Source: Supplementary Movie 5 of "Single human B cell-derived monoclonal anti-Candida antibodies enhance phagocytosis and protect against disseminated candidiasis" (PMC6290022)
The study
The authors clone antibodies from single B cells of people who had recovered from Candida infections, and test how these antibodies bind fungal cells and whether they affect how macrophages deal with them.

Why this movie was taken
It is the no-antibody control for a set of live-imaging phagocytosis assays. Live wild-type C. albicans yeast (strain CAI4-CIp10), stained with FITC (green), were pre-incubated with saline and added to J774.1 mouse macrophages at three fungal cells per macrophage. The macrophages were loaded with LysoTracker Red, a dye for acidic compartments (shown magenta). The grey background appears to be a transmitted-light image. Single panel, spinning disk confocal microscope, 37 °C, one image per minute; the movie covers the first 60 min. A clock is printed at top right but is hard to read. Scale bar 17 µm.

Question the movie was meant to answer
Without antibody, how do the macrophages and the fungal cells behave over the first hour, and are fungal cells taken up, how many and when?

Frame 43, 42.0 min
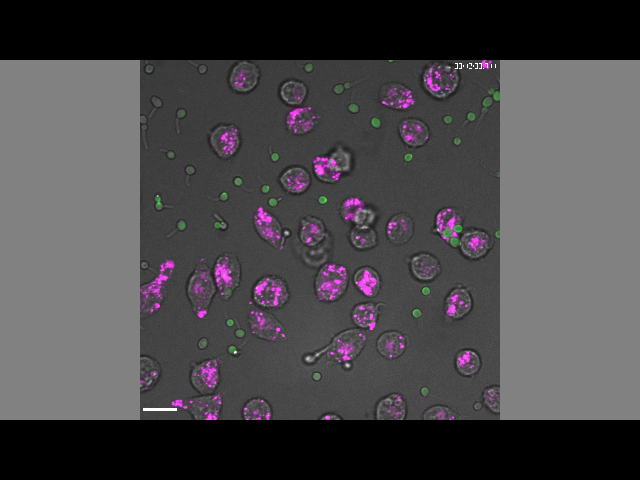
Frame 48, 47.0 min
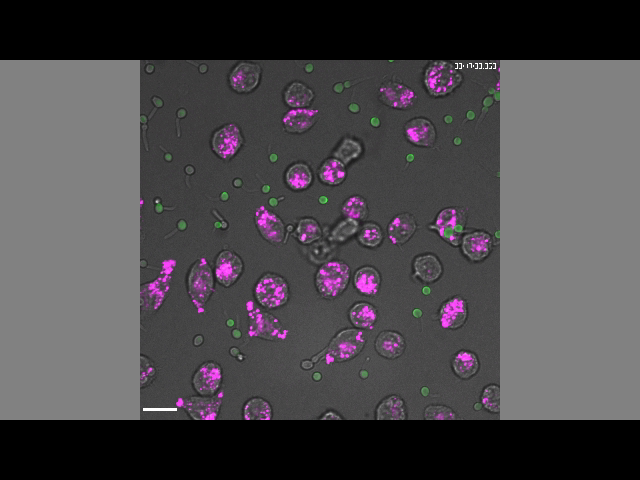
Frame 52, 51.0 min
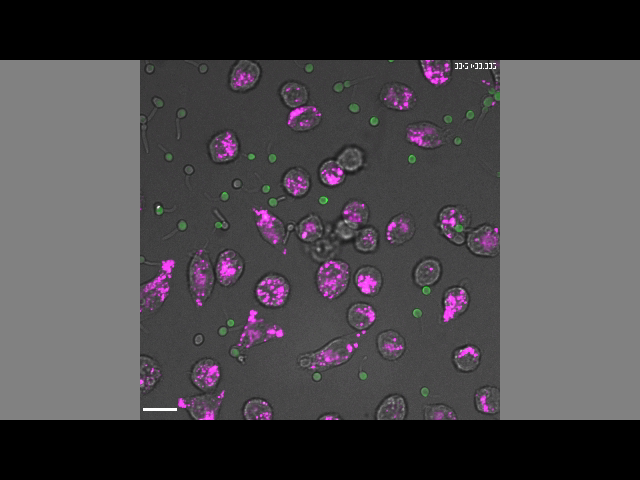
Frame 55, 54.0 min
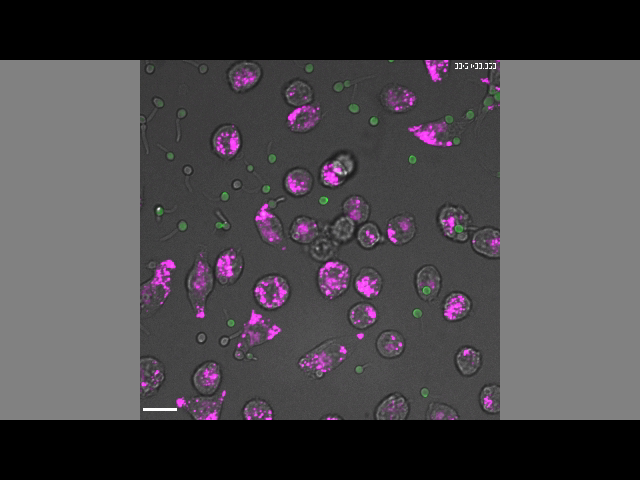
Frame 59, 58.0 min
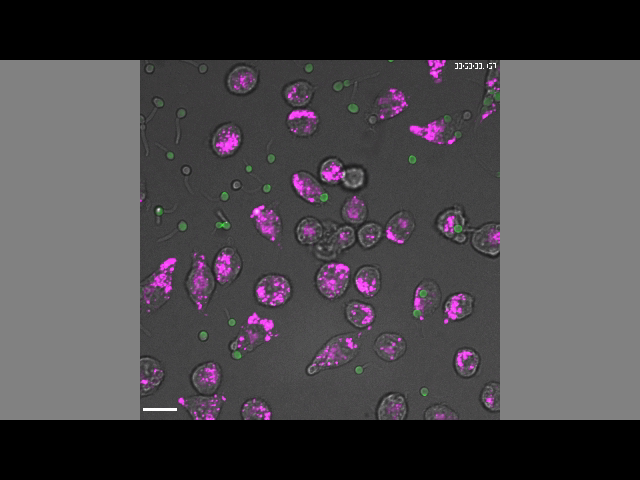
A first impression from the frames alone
A heavily loaded macrophage appears to lose most of its LysoTracker signal. Seen: this cell is packed with LysoTracker-positive vesicles from about 25 to 40 min. The signal thins from about 42 min, and only a few clusters remain at 52-59 min, when the outline is lumpy and yeast-sized bodies sit at its margin. Neighbouring macrophages keep strong signal, so field-wide bleaching is unlikely. The notes record the rounding at 50-51 min but not this loss. Established: LysoTracker needs an acidic lumen, and in other work hyphal growth and fungal products can damage or neutralise phagosomes and lysosomes. Inference: acidic compartments may have been consumed by fusion with several phagosomes, neutralised, or made leaky. Vesicles moving out of the thin plane as the cell rounded is the main alternative.

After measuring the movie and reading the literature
A yeast-loaded macrophage loses acid-dye signal, cause unknown
One macrophage covering several yeasts brightened and then dimmed by about three quarters in an acid-seeking dye; a second fungus-loaded macrophage in another movie dimmed faster than its neighbours, but a macrophage with no visible fungus dimmed even more, so the cause cannot be settled from these single-plane movies.

The loss is real; its cause is not settled. In the named macrophage, LysoTracker signal falls about 73% between frames 25-30 and 55-60, starting near frame 33. Field signal rises meanwhile, so bleaching is excluded. The event is a hump: the cell began with few labelled vesicles, brightened about nine-fold up to frame 26 as it stretched over the yeasts, then dimmed to about twice its starting level.

The evidence against a fungal cause comes first. One macrophage with no visible fungus in the same field lost about 90% of its signal and partly regained it by the end. That is the first reader's own refuting condition in part, though the cell was round throughout rather than rounding. In Movie 4, one macrophage holding about four yeasts gained an intense label-filled body.

I then tested whether rounding moves vesicles out of the single plane. It fits only the last third: over frames 41-60 the dark rim of a rounding cell returns as label falls (rho -0.90). The first quarter of the fall, frames 26-40, shows no such link (-0.04), nor do frame-to-frame changes (-0.05), and the fungus-free cell dimmed with a nearly constant rim. Of 18 tracked cells, 14 show more label when elongated, but only 7 clearly.

A fifth extra movie, the saline control with filamentous fungi, gives support to a fungal effect. One macrophage that took up filaments fell to 0.34 of its starting label by frames 19-24, while three control regions covering four cells kept 0.79, 0.87 and 0.90. It dimmed while stretching, not rounding. But I chose it by eye, the whole field dims to about half by the end, and by the end two control regions are also near half. Movies 1 and 2 are confounded by field-wide dimming.

So two loaded cells fit and one does not, and one fungus-free cell matches the loss. A fungal-load effect is the leading single reading at about 40%; consumption, neutralisation and leak cannot be told apart.

The paper uses the dye, present in the medium throughout, to mark macrophages and does not analyse its intensity in what I read. The nearest opened work describes lysosome insertion into growing Candida phagosomes (PMC7713255), phagosome leak over hours (PMC6134096) and delayed dye arrival at phagosomes in this same system (PMC4324242). A fall in the cell's free vesicle pool would be a new case of that known kind. A blinded count of loaded and unloaded cells in z-stacks with a pH-insensitive load would decide it.

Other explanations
1. Vesicles leaving the single plane as the cell rounds, about 30%. For: over frames 41-60 dark-rim pixels rise as magenta falls (rho -0.90), -0.74 over all frames. Against: the first 25% of the fall (frames 26-40) occurs with no link to the rim (rho -0.04), frame-to-frame changes are unrelated (-0.05), frames 1-25 show none (0.04); the fungus-free cell dims with its rim almost constant (-0.18); across 18 tracked cells elongation goes with more label in 14, but above 0.3 in only 7, median 0.19, and some tracks merge neighbours. 
2. Fungus-independent drift of dye or vesicle content, about 20%. For: the fungus-free cell's fall and partial recovery at constant rim; the target's rise began before contact. Against: does not explain the Movie 6 difference. 
3. Dying macrophage, about 7%. For: lumpy outline at 54-60 min. Against: bright clusters remain, cell intact. 
4. Bleaching, focus drift, washout, about 3%: field signal rises. 
FITC fading is not usable as a pH clue: green on the same yeasts switches off and on before uptake.

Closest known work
Nearest opened: PMC7713255 (by keyword), commentary: Candida hyphal growth triggers a second wave of lysosome insertion into the phagosome. Same proposed drain on lysosomes; the passages read do not describe loss of the whole cell's LysoTracker signal. 
PMC6134096 (opened by keyword): hyphal expansion causes phagosome leak and alkalinisation, imaged over 4 h; a phagosome, not whole-cell, result. 
PMC4324242 (opened by keyword): same strain, J774.1 and primary macrophages, 1 µM LysoTracker Red, 1 frame/min; dye arrival at phagosomes with live fungi is delayed. Same set-up, scores single phagosomes. 
PMC11482207 (opened by keyword): LysoTracker entering fungal cells as a death marker. 
PMC6199499, PMC3953444: search abstracts only, phagosomal neutralisation. 
Left as new: only the time course of the free vesicle pool in loaded cells, from 2 cells (searches 36, 37 gave no direct match).

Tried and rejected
I first favoured rounding out of the plane at about 70%; the phase-by-phase and first-difference tests, the constant rim of the fungus-free cell and Movie 6 went against it, so it is lowered to 30%. Automatic tracks show six-frame-mean drawdowns to 0.13-0.37 in several of 18 cells, but some start dim and some merge neighbours, so they are not used as controls. The cell at (416,133) dims to about a third and recovers, but took up an unlabelled object near frames 4-10. Pooled elongation correlation (0.25) treats repeated frames as independent; its p value is not used. First segmentation returned nothing, replaced in a check.

